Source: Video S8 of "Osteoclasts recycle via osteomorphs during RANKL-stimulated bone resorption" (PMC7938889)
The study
The authors use intravital two-photon microscopy of the tibia in anaesthetised mice to follow osteoclasts over hours, and test how they respond when RANKL signalling is stimulated, blocked or released from block.

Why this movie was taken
It belongs to the drug withdrawal experiment. OPG:Fc is a decoy receptor that blocks RANKL; the frames labelled 'treatment withdrawal' were filmed 3 weeks after it was stopped. The published caption says an earlier part shows a mouse still on OPG:Fc; whether this file includes that part is unsure. Mice are mixed bone marrow chimeras: one donor gives red myeloid cells (LYSM, tdTomato), the other green CSF1R cells (GFP). Large cells carrying both colours on the inner bone surface are taken as osteoclasts. Some sequences show the red channel only. Flat coloured shapes are tracked cells painted in by the authors. Clock is hh:mm:ss, from 0 to about 6 h 54 min; it may restart between sequences. Scale bar 50 µm.

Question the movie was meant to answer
How do osteoclasts look and behave over several hours after RANKL blockade has been withdrawn, including their size, shape, movement and dealings with neighbouring cells?

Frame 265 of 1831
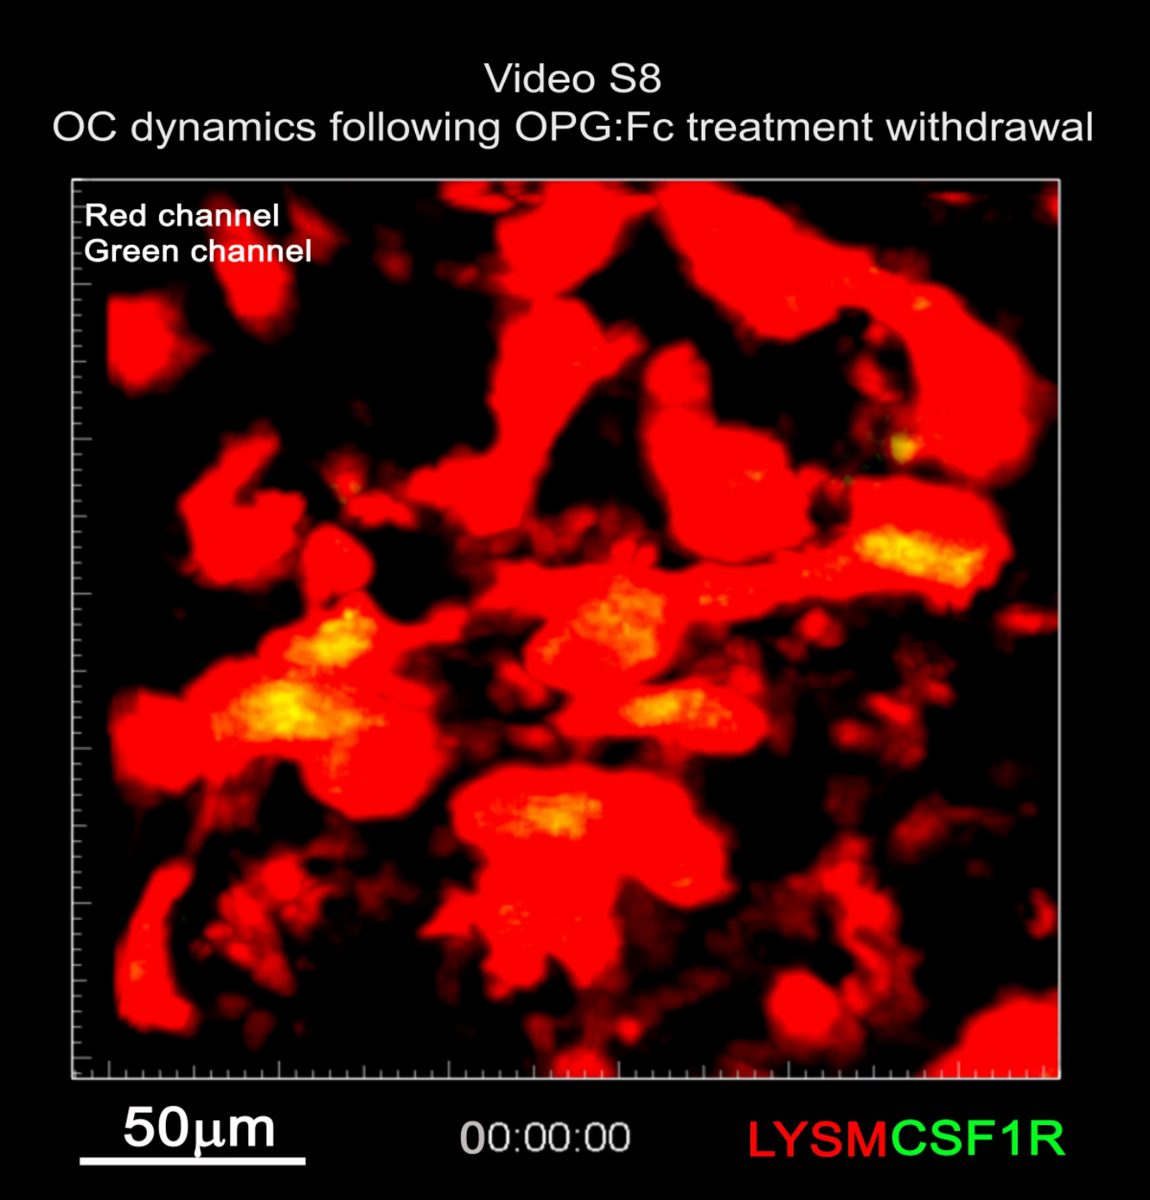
Osteoclasts, the cells that resorb bone, form when myeloid precursors fuse, which needs CSF1R signalling for survival and RANKL, largely from osteocytes and other stromal cells, for differentiation. The opening sequence is a mouse still on OPG:Fc, which soaks up RANKL. Over 49 minutes its bone surface shows mostly small, branched tdTomato cells and loose clusters that shift and change shape. Few carry both reporters, no fusion or fission is marked, and under a third of the tdTomato area lies in bodies at least 15 µm wide. This fits a review of this line of work, in which OPG:Fc removed osteoclasts while precursors and fission products accumulated (PMC9718877). tdTomato fades across the whole field, so bleaching or depth may hide some cells.

In another field, three weeks after withdrawal, large tdTomato osteoclasts crowd the surface, and nearly three quarters of the tdTomato area lies in such wide bodies. Many span 50 µm or more, with lobes, blunt arms and a long bridge joining two bodies. Several also contain patchy CSF1R-GFP, and since each reporter comes from a different donor, this suggests that precursors fused, though overlap is possible. Saturated tdTomato may hide cell borders. In a similar mouse model, three weeks after the last dose precedes the overshoot in serum TRAP (PMC11909728), so large cells need not mean peak resorption, and resorption is not shown here.

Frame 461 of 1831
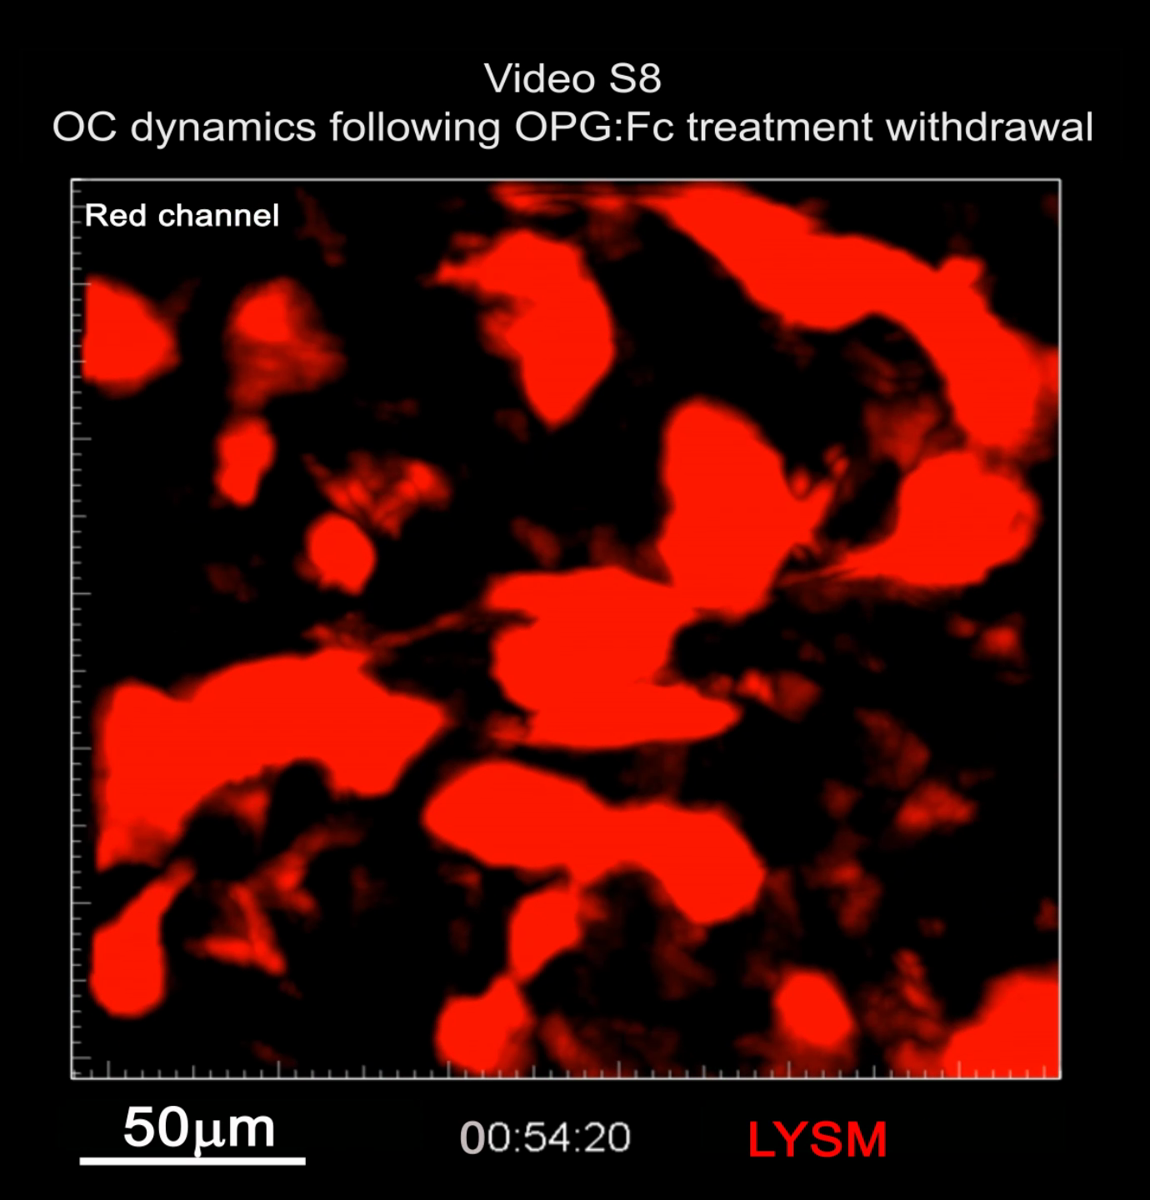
The osteoclasts are being remodelled by joining and splitting at once, with most large cells staying on the bone surface. The central osteoclast meets the one above it, marked by the authors as fusion at 10 minutes, and the two remain joined at 54. Meanwhile its bridge to the neighbouring osteoclast is a thin, streaked band by 22 minutes, marked as fission, and then frays to strands, leaving that neighbour compact with a tapering tail. The lobed cell below draws out an arm that beads into two bodies, and the authors mark a second fission at the arm's root between 41 and 54 minutes, although tdTomato still joins it there. Elsewhere, one osteoclast withdraws a long arm within about 20 minutes. Shapes jump between the opening still and 2 minutes, so part of the record is probably left out and these early times are uncertain.

Probably actomyosin contraction and opposing pull from adhesions stretch and sever these bridges, while fusion needs close membrane contact and fusogenic proteins such as DC-STAMP. The separated bodies stay bright and intact, which argues against apoptotic fragmentation. With only saturated tdTomato shown, though, cytoplasmic mixing is unproven, and very thin links could persist unseen.

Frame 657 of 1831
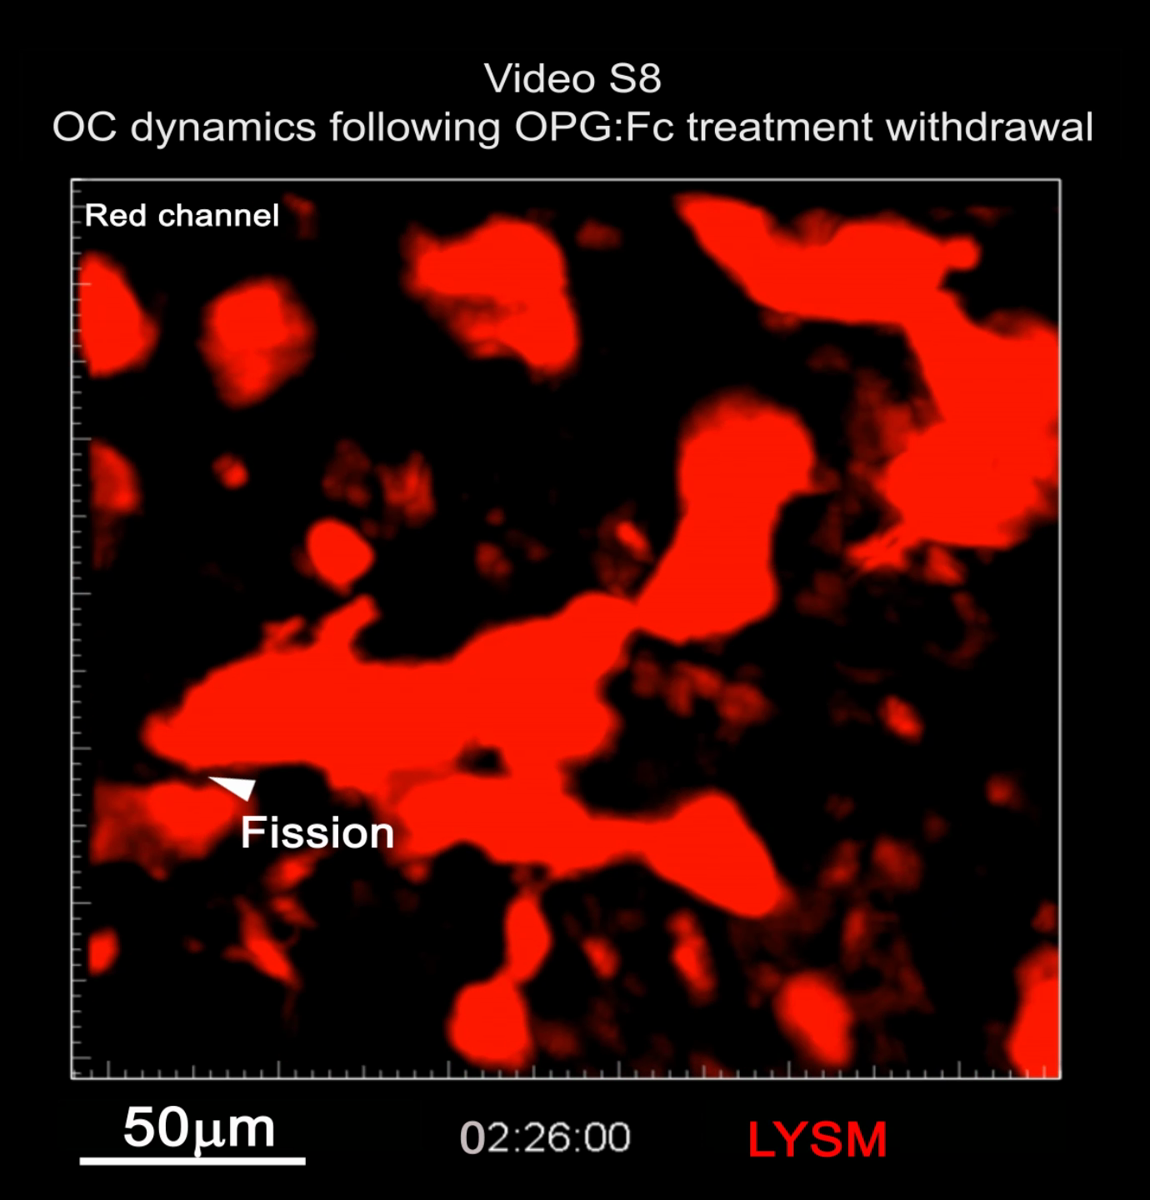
A product of fission is being reused: the compact osteoclast that had split from the central pair joins the long osteoclast above it. The authors mark this "Recycling 1" from about 1:00 to 1:07, while the contact is still narrow, and by 2:26 the two share a broad body with no visible boundary. This strengthens the case that fission yields living, fusion-competent cells. Re-fusing such a cell could probably rebuild a large osteoclast without differentiating new precursors.

The central osteoclast also gains partners. The large cell beside it advances until the gap closes (marked fusion, 2:10), then a short bridge reaches the lobed cell below (2:15 to 2:20), forming a network well over 100 µm long. As its front joins, the advancing cell's rear pulls away from a body left behind, marked fission at 2:23 to 2:26, perhaps because trailing adhesions hold while the front contracts. The earlier central fusion has meanwhile narrowed to a slim neck, so that union may be reversing. Saturated tdTomato alone cannot prove that cytoplasm is shared.

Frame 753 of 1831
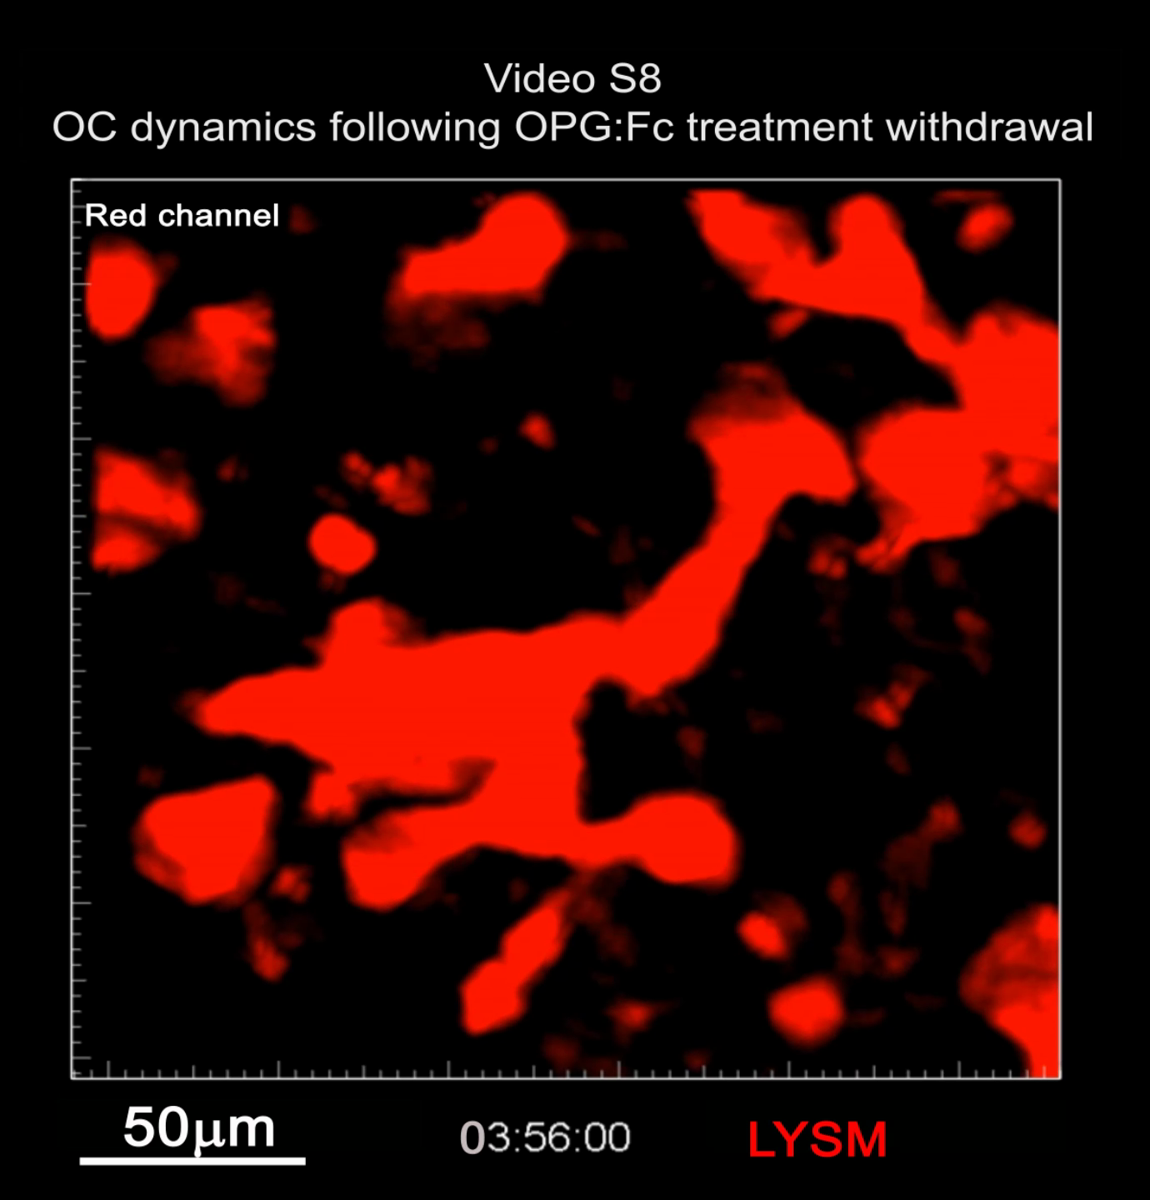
The osteoclasts are consolidating the network they built rather than breaking it up. The neck to the upper cell is still very slim at 3:18 but has become a thick arm by 3:41, so the union is not reversing as I suggested. Probably cytoplasm and membrane flow in once tension eases, although a brief separation and re-fusion at the neck cannot be excluded.

The link to the lobed cell below also broadens on one side, while its other contact opens into a slit and the cell's long arm shortens. Contacts are thus being kept and released separately, probably through local adhesion and contraction.

The body left by the last fission becomes compact and fuller over 90 minutes and stays apart, which fits a living cell better than dying debris. The upper osteoclast meanwhile extends a lobe toward the large neighbouring osteoclast, whose own bridge is thinning; a narrow gap still separates them, so no fusion is visible yet.

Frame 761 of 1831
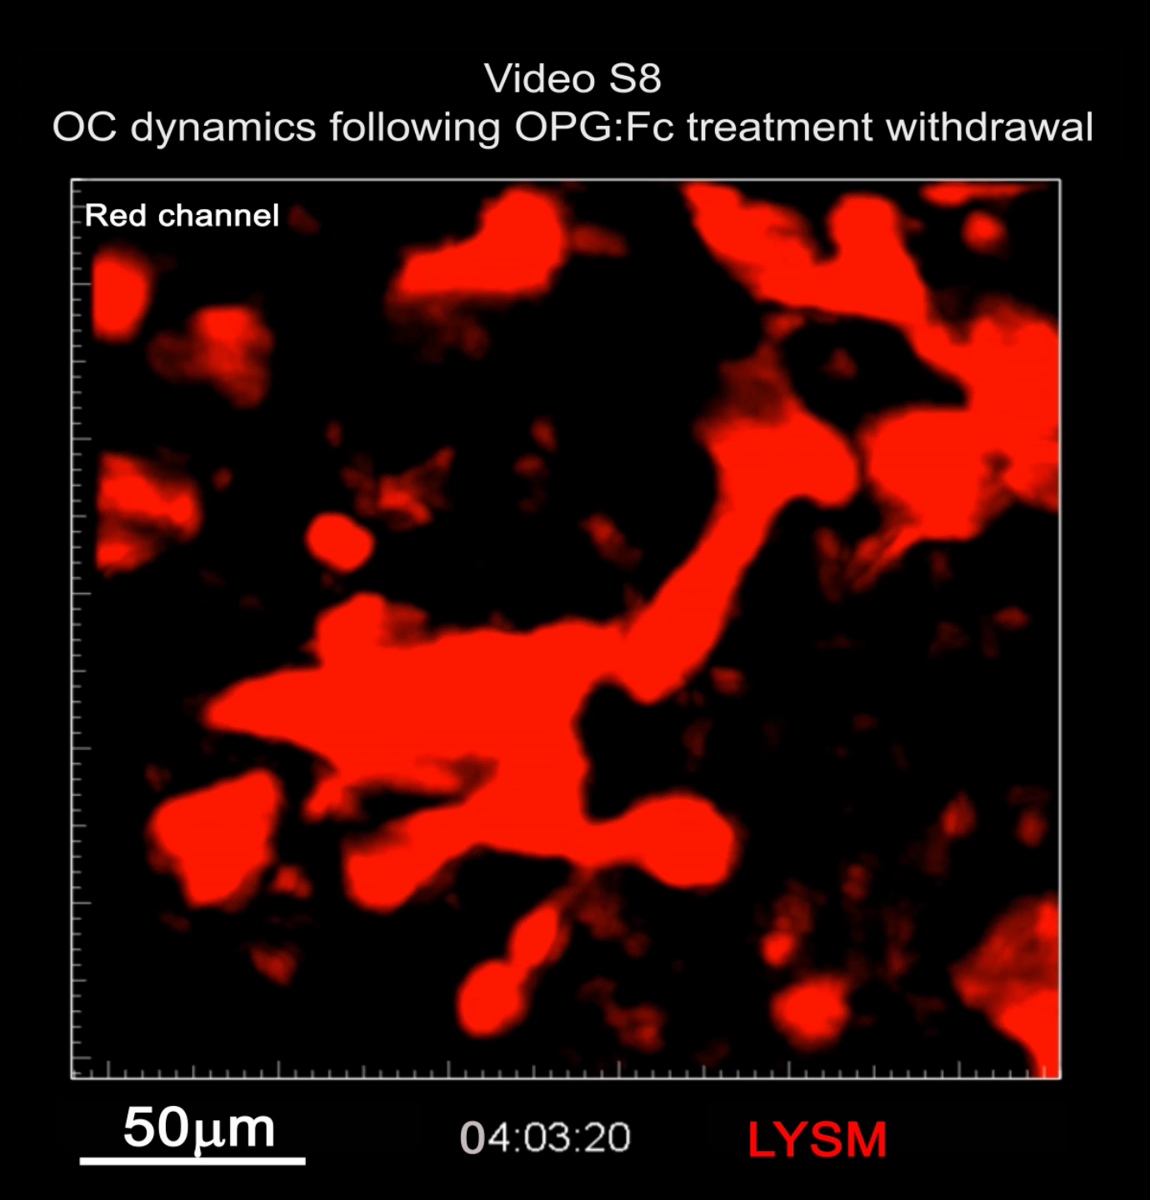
The osteoclast network holds its shape over these seven minutes, so the joins made earlier persist while tension seems balanced. The arm to the upper cell stays thick, and the lobed cell keeps its broad link. The upper osteoclast and its large neighbour still face each other across a narrow gap without visible fusion; being close is evidently not enough, and they may lack adhesion or fusogenic contact. The neighbour's bridge is no longer clearly thinning, so my earlier hint that it might be parting is weaker.

The clearest change is in the dumbbell-shaped tdTomato body below the network, the former arm of the lobed cell. Its waist narrows slightly as its far end rounds up, but the two ends remain one body, as they have since the arm beaded. Only a faint strand links it to the lobed cell, so it probably remains a separate fission product that could split again or rejoin.

The small, dim tdTomato cells around the network shift, appear or vanish within minutes, probably as motile myeloid cells crossing the imaged depth, whereas the osteoclasts remain largely in place.

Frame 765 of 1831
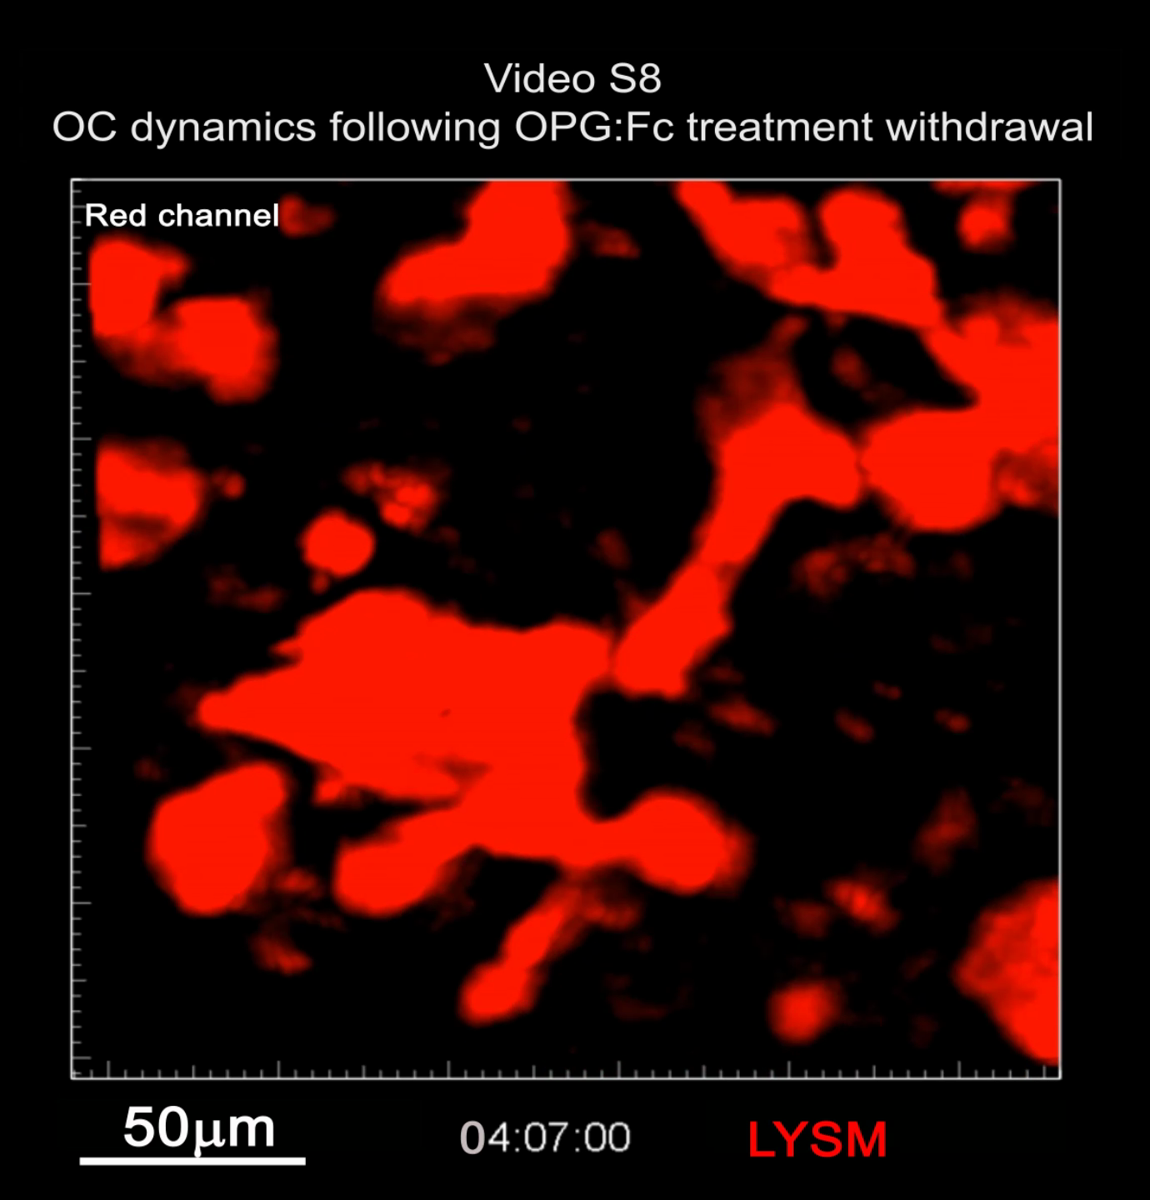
The osteoclast network may be starting to exchange partners. The arm to the upper cell, which I read as a stable join, now narrows sharply where it meets the central osteoclast, leaving at most a thin connection, and a second waist appears farther along it. At the arm's other end, the upper osteoclast closes most of the gap to its large neighbour, and their edges now seem to touch. Contraction toward the new contact could be pulling on the old join, but touching is not yet fusion and the pinch is not yet fission.

The fission product below, cut from the lobed cell, has largely lost its waist and become an even spindle, so it is not dividing again for now.

The central osteoclast's upper knob fills out into a broad shoulder, probably as cytoplasm spreads there. However, several separate cells also look fuller or brighter at once, so a slight shift in imaging depth could contribute to these shape changes, including the pinch.

